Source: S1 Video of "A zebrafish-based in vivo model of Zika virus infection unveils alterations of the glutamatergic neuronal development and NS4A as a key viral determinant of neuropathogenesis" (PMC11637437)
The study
The authors inject ZIKV (strain H/PF/2013) into the yolk of zebrafish embryos about 2 hours after fertilization and follow development, brain and behaviour over the next days. Controls (mock) are injected with cell culture medium only. Some infected animals also get 100 µM NITD008, a nucleoside analog that inhibits the viral RNA polymerase, added to the water 4 hours after injection.

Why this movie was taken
It is part of a touch-elicited escape test, in which an animal is stimulated by touch and its movement is watched, at 2 days post-fertilization. It was filmed in transmitted light with a phone on a stereomicroscope at 30 frames per second; there is no fluorescent marker. The bright circle is the microscope field. The caption lists three conditions: mock, ZIKV and ZIKV + NITD008. They appear to be shown one after another with on-screen labels; the first frame has no label and the last reads "ZIKV + NITD008". Playback speed relative to real time and scale are not given.

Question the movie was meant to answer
How do embryos in each condition move when touched, and do the conditions differ?

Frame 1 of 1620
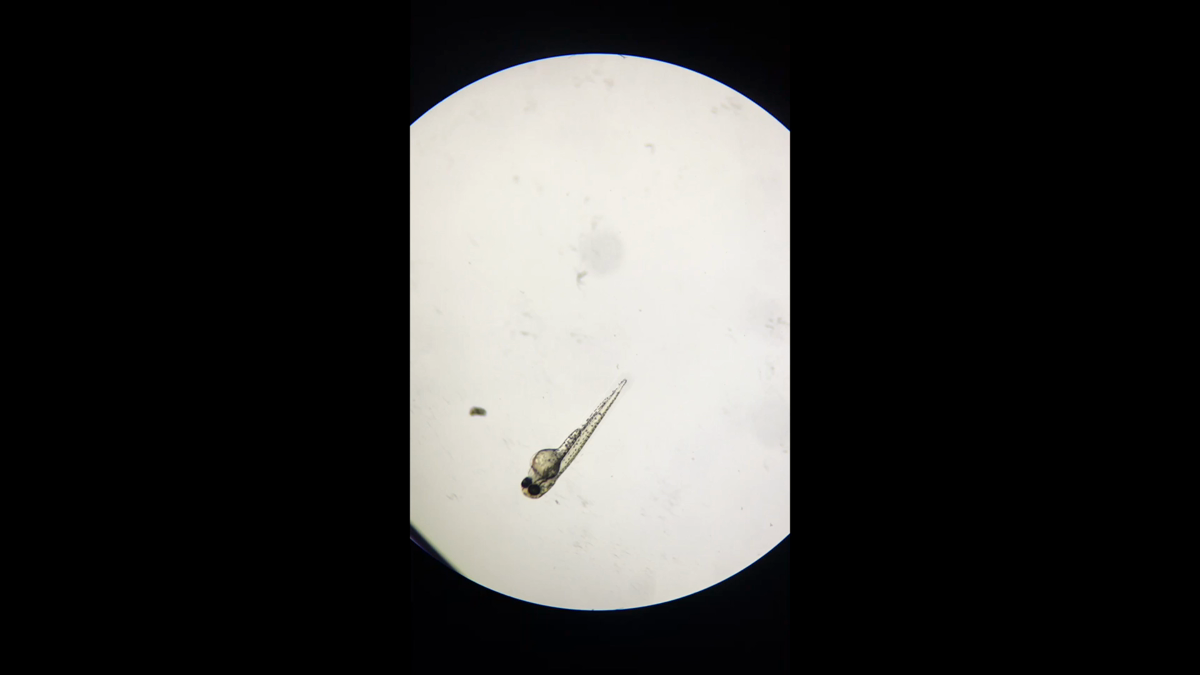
A 2-day zebrafish embryo rests out of its chorion with its escape circuit apparently idle: the body is straight, with no tail bend. It still lives on maternal yolk, the rounded sac behind the head with an extension running beneath the trunk. Melanin, the main contrast here, has filled the eyes and the melanophores along trunk and tail, as expected at this age.

From other work, touch on the trunk or tail excites Rohon-Beard sensory neurons, and touch on the head excites trigeminal neurons. These drive hindbrain reticulospinal cells, including the Mauthner pair, and spinal interneurons. Motor neurons then contract the muscle on one side into a fast C-bend while the other side is inhibited, and alternating contractions propel the fish away. None of these cells is resolved here, so movement is the readout of the whole chain.

The test asks whether ZIKV, which can infect neural progenitors, weakens that chain, and whether blocking viral RNA synthesis with NITD008 preserves it. This animal is probably the mock control, going by caption order, though it is unlabelled. Its straight axis and well-formed eyes show no gross malformation, but one still frame cannot establish responsiveness, and no touch is visible yet.

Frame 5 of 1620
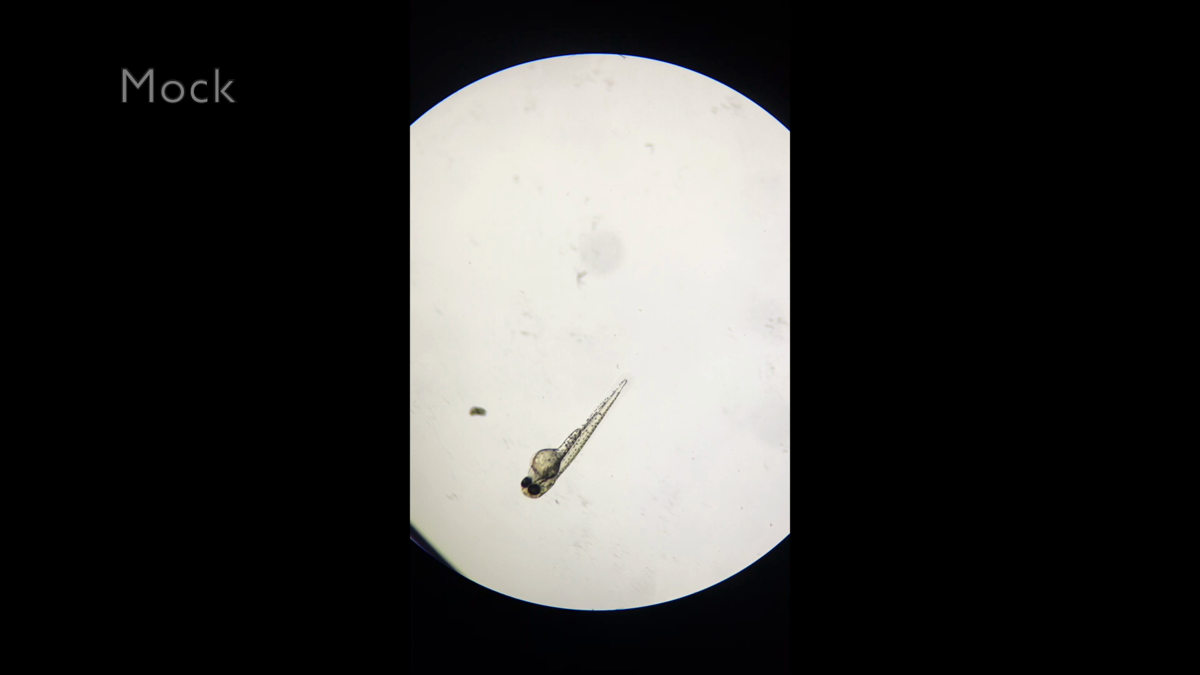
The embryo stays at rest: its trunk, tail and head hold the same position over these four frames, roughly 0.13 s at the filming rate if playback is real time, so no motor burst has occurred. That is far too short to judge its spontaneous activity. From other work, the early coiling driven by electrically coupled spinal neurons has largely faded by 2 days, and embryos mostly lie still between stimuli, so quiet here is expected and does not suggest a deficit.

The label now identifies this animal as mock, confirming the earlier guess. Its yolk was therefore injected with culture medium alone, and its response will show what the touch circuit can do after the injection itself, without virus. Any weaker response in the ZIKV animals must be judged against that baseline. No touch on the embryo is visible yet, so its escape circuit remains untested.

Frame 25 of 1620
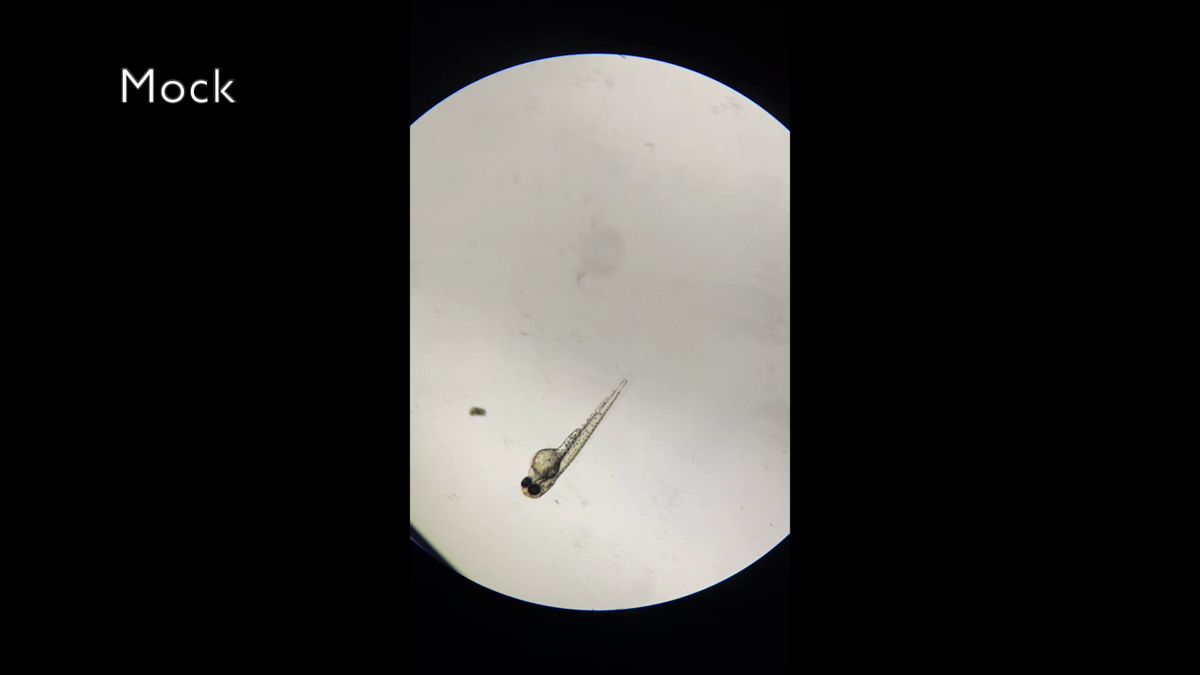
The mock embryo is still at rest, with its head, yolk and tail tip in the same place over these 20 frames (about 0.7 s if playback is real time). Its motor neurons have therefore produced no visible bend, and the touch circuit remains untested.

What changes is its surroundings: by the last frame a broad, blurred shadow has fallen across the water beyond the tail, probably the experimenter's hand or probe coming in above the focal plane. The embryo has not moved in response, but the shadow is at most three frames old, too recent to rule out a response to the dimming. From other work, visually evoked startle appears only around the third day, as retinal output to the brain matures, so a 2-day embryo is not expected to flee a shadow. If it moves once the probe arrives, mechanosensory input, from contact or possibly from water displacement, would be the likelier trigger.

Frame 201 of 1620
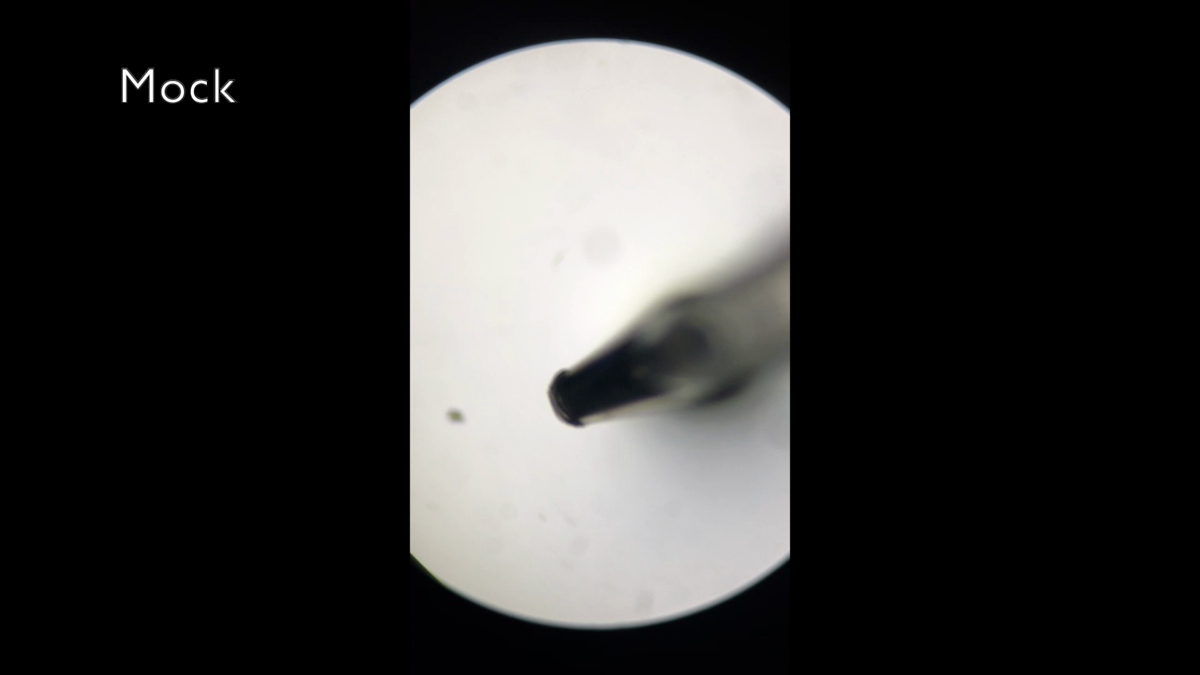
The mock embryo escapes from a touch to the tail, and its swim is visible. It stayed straight and still while the shadow cleared and the probe came down over its tail. The trunk was then pushed to a new angle under the probe. Within 3 frames (0.1 s if playback is real time) it had turned further, its tail swept into a blurred bend and its head surged forward. It left the field headfirst about 0.3 s after the push, with the body bending the opposite way on the way out. Axial muscle on the two sides was therefore being driven in alternation.

The stillness through dimming and approach, and the start right after the trunk was displaced, point to mechanical contact as the trigger rather than vision. Rohon-Beard neurons in the tail probably drove the hindbrain and spinal swimming circuits. Nearby debris hardly moves as the fish leaves, so no current carried it. Sampling every third frame is too coarse to measure the first bend.

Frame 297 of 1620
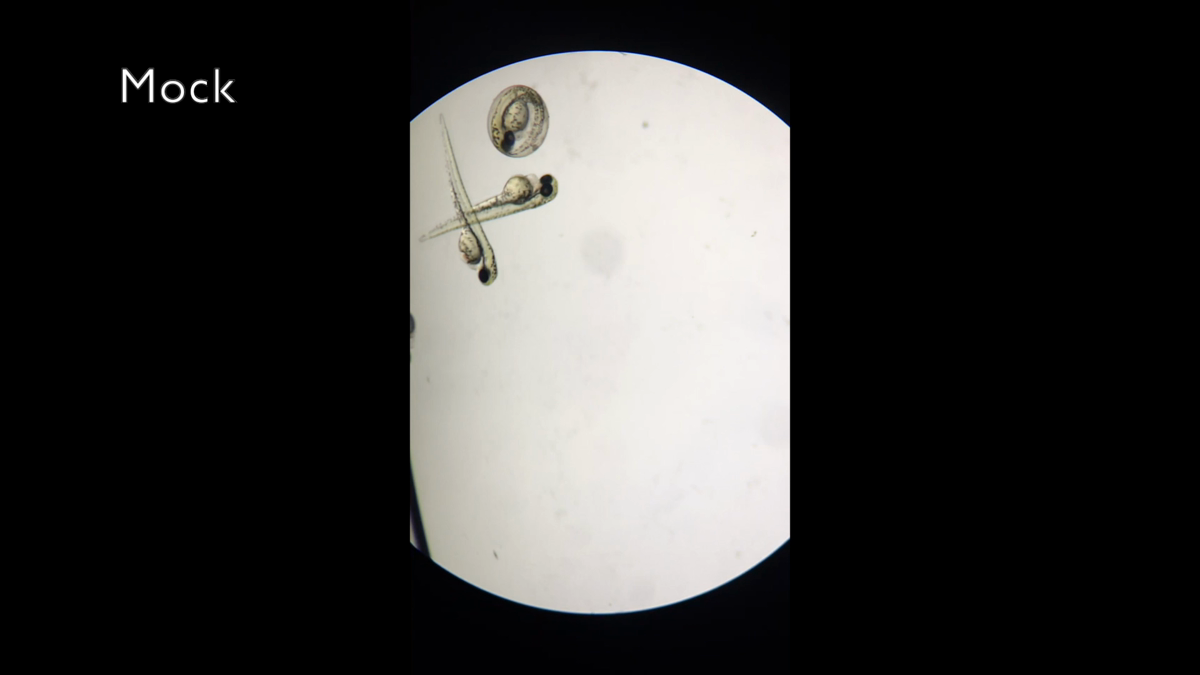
The mock embryo's escape ends in a short bout followed by rest. Its tail left the field at the edge nearest the wall, and a hatched embryo's head is visible at that same edge about 18 frames later (0.6 s if playback is real time), so it is most likely the same fish. It now lies straight with its head toward where it started, so it turned round out of view, perhaps at the wall. From other work, a light touch at this age evokes a burst of swimming that can last a few seconds [PMC13642170]; this bout was shorter.

Its later approach is not swimming: embryo and debris keep the same spacing, so the dish was being moved while its motor circuit stayed quiet.

The dish then carries this fish out of the field and brings other mock embryos into view, two hatched and crossed and one still curled in its chorion, with another hatched fish just entering at the wall. Uneven hatching is normal around 2 days, when hatching-gland enzymes soften the chorion. None of these animals has responded yet.

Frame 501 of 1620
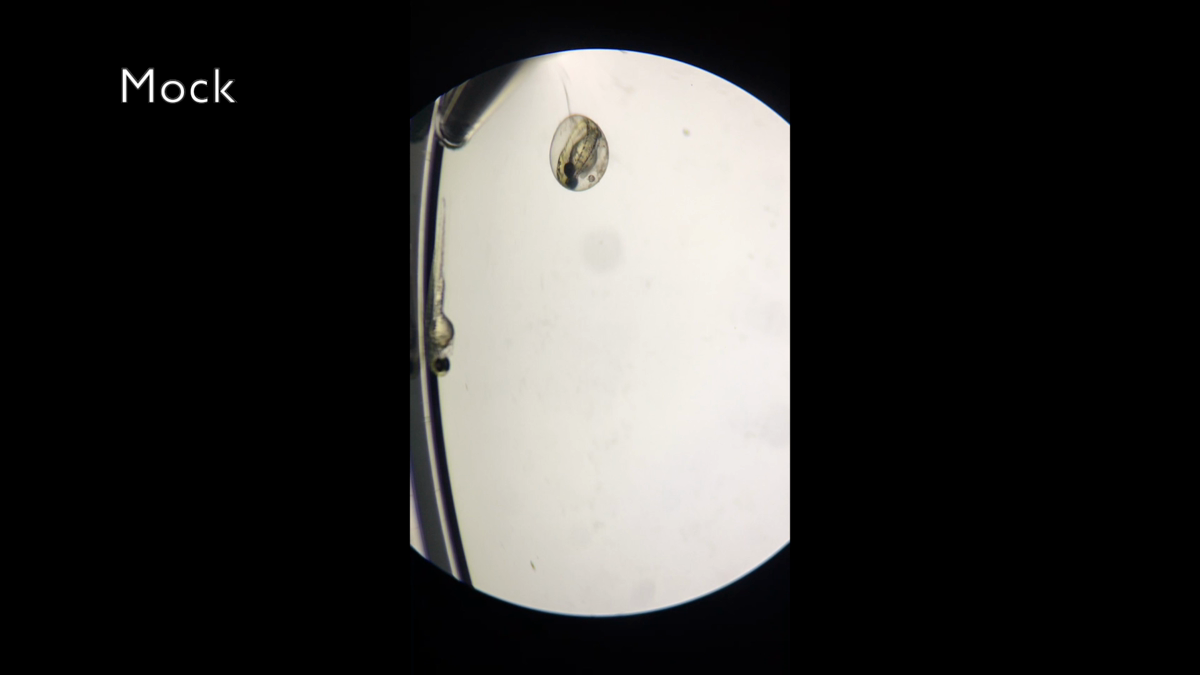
The two hatched mock embryos that lay crossed both escape, and their bends are visible. They stayed motionless until the probe tip reached the tail of one. Within 3 frames (0.1 s if playback is real time) both bodies were blurred by strong bends, and 3 frames later both were crossing the field away from the probe. One covered about 1.4 body lengths in that 0.1 s, and both were gone within 0.3 s of the start. The fish at the wall and the debris kept their places, so no current swept them. Touch to one tail probably fired its escape circuit; the other lay across it and was probably triggered by its neighbour's bend, since the probe was not on it.

The encapsulated embryo turns and shifts as the probe passes beside it, before the escape, so the chorion was probably pushed round and coiling inside is not needed to explain it.

The wall embryo is probably a different animal from the first escaper, which the dish movement left several body lengths away. It stays put although the probe tip comes to the end of its tail; without confirmed contact that is not a failed response.

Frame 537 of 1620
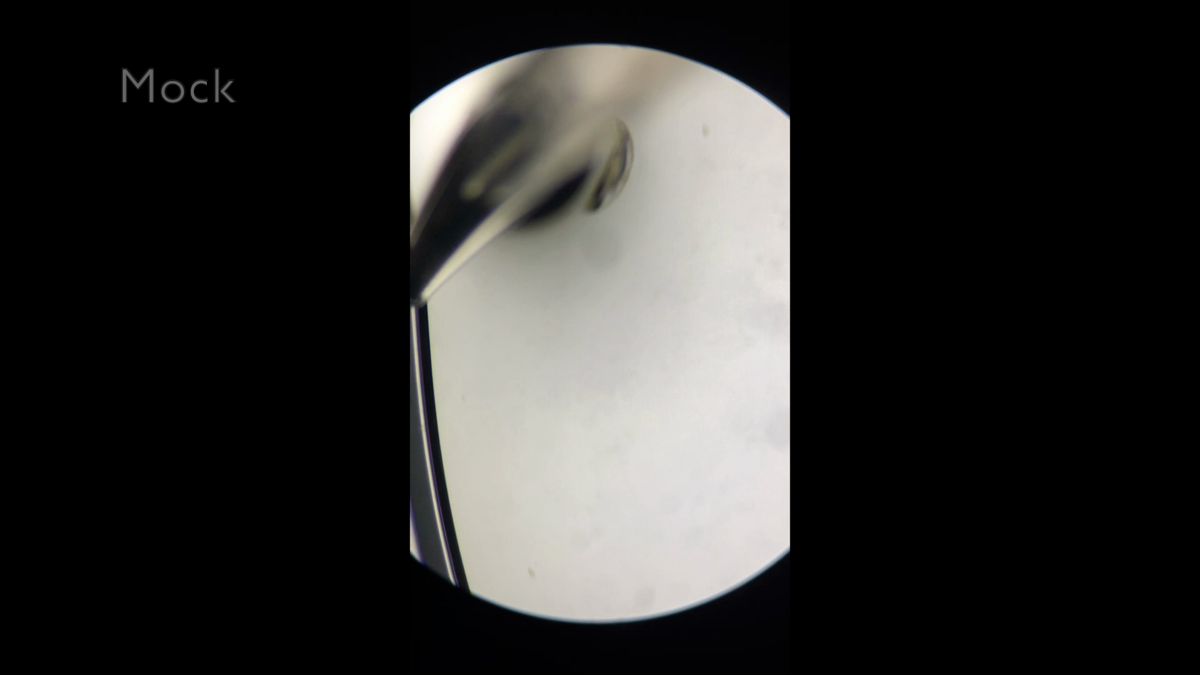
The wall embryo escapes from a touch to the tail and darts headfirst along the dish wall. The probe tip slides along the wall and overlaps its tail for at least 12 frames while head and yolk stay still, so mere nearness was apparently not enough. Then, within 3 frames (0.1 s if playback is real time), it has left its place and only its trailing end is seen about two body lengths farther along the wall, ahead of its former head position. It is therefore not hidden by the shaft. Firm contact probably fired Rohon-Beard neurons in the tail, which recruited spinal and reticulospinal circuits; which hindbrain cells took part cannot be told from the movement. The first bend falls between the frames examined.

The earlier lack of movement was therefore not unresponsiveness. All four hatched mock embryos have now swum away within a few tenths of a second once they started.

The encapsulated embryo's apparent distortion and shift follow the probe passing over it, so they do not show coiling. The fading label suggests the mock sequence is ending.

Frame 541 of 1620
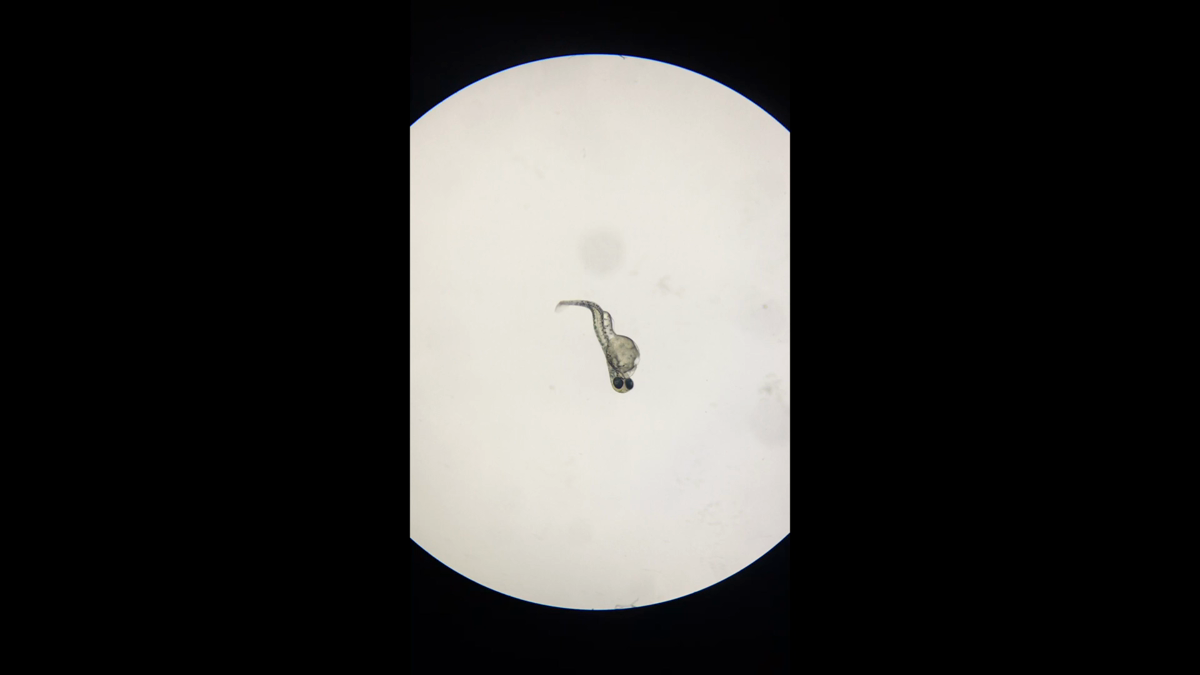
The recording cuts to a different animal, probably from the ZIKV group by caption order although no label is shown yet, so the difference is between animals and not a response. This hatched embryo rests with its tail turned almost at a right angle to its trunk, near the end of the yolk extension, whereas the first mock embryo lay straight. Its yolk bulges to one side while both eyes show, suggesting that the body is also twisted or rolled.

One posture cannot separate a fixed curvature from an active muscle bend; if it persists at rest, a malformed axis is likelier. Infection could probably cause that by disturbing notochord, muscle or neural tissue, or through general sickness. A clear rim around the yolk might be mild oedema. The eyes and melanophores are well pigmented, so development has not broadly stopped. A bent body could itself spoil propulsion, so weak swimming alone would not prove neuronal damage. No touch is visible yet.

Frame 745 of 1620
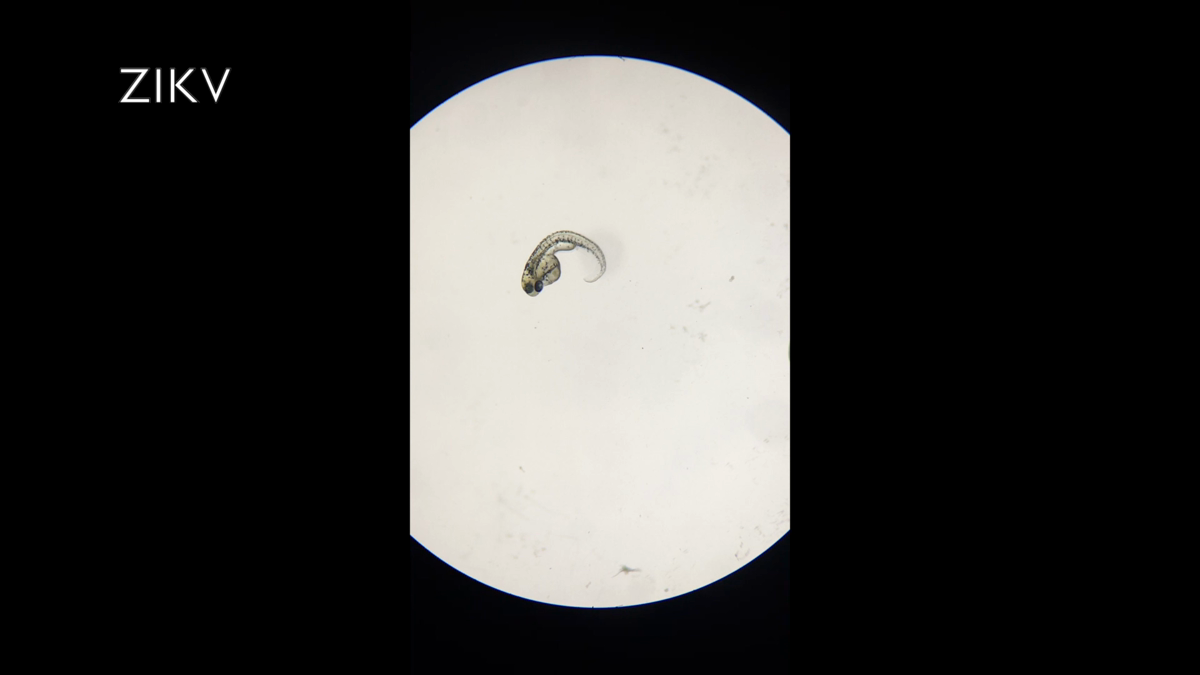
The first ZIKV embryo swims vigorously but in tight circles. After at least a second at rest it starts within 3 frames, then turns in one direction for about 3 s if playback is real time, making about six full turns, roughly two per second. The distal tail beats in a blur while the body pivots around the yolk, and the fish ends less than one body length from its start. Touched mock fish crossed more than a body length in 0.1 s. Spinal drive and muscle therefore work strongly and for long, but the force becomes rotation.

The dish jerks in the same 3 frames in which the swim begins, so touch or the jolt may have triggered it; no probe is visible. The tail straightens at moments during swimming but is sharply bent again at rest afterwards, as it was before, which favours a fixed tail kink. A kinked body could steer the fish round, as could stronger drive on one side or a balance defect.

A more curved embryo, another individual, then comes into view as the dish moves. Its comma shape, concave toward the yolk, suggests a malformed axis. In other zebrafish work, loss of the Reissner fibre in cerebrospinal fluid curves the body [PMC6089837]; the cause here is unknown.

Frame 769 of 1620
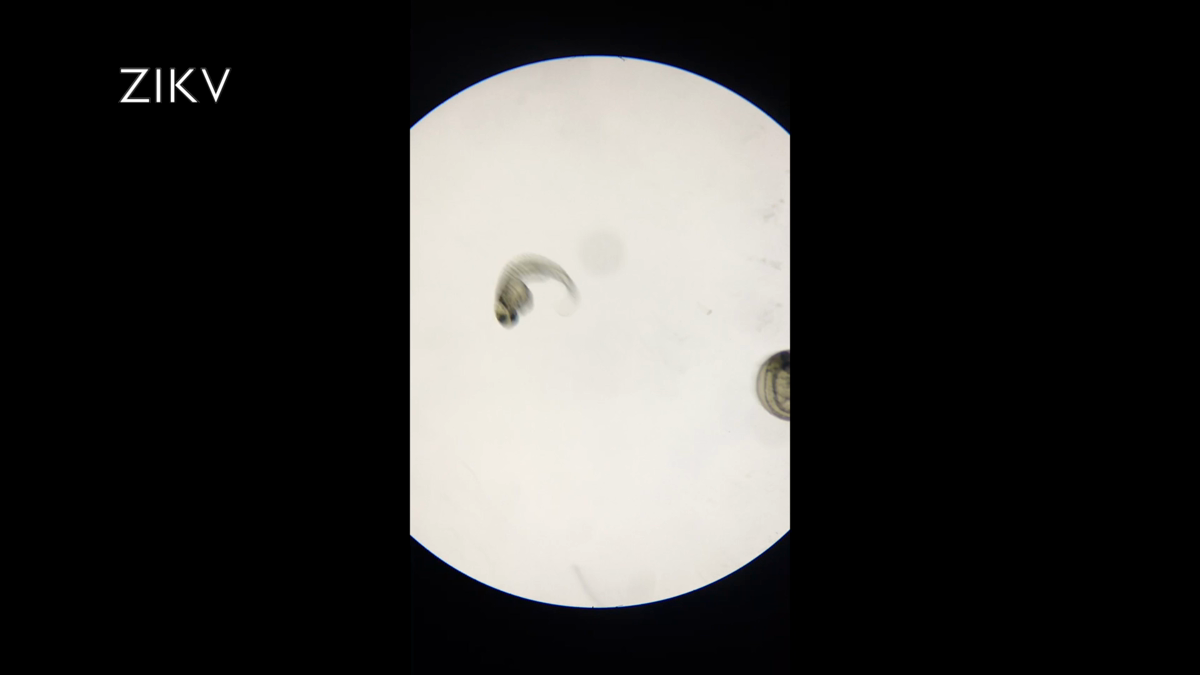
The curved ZIKV embryo stays motorically quiet until it is abruptly jolted, without leaving its place. For about 20 frames (0.7 s if playback is real time) it travels only with the dish, keeping its spacing to nearby debris and the same comma shape. Added to the earlier stretch, that constancy strengthens the case for a malformed axis, since a muscle bend would probably have relaxed.

In the last frames its trunk, yolk and tail blur while its eyes stay clearer. A dark piece of debris is smeared into a streak at the same moment, so at least part of the dish was moving and passive rocking is the more likely cause. An encapsulated embryo farther away stays sharper, so a muscle twitch added to the jolt cannot be excluded. No probe is visible, so this is not a test of touch.

The encapsulated embryo has come into view as the dish moved. A mock embryo was also unhatched, so it does not show delayed hatching.

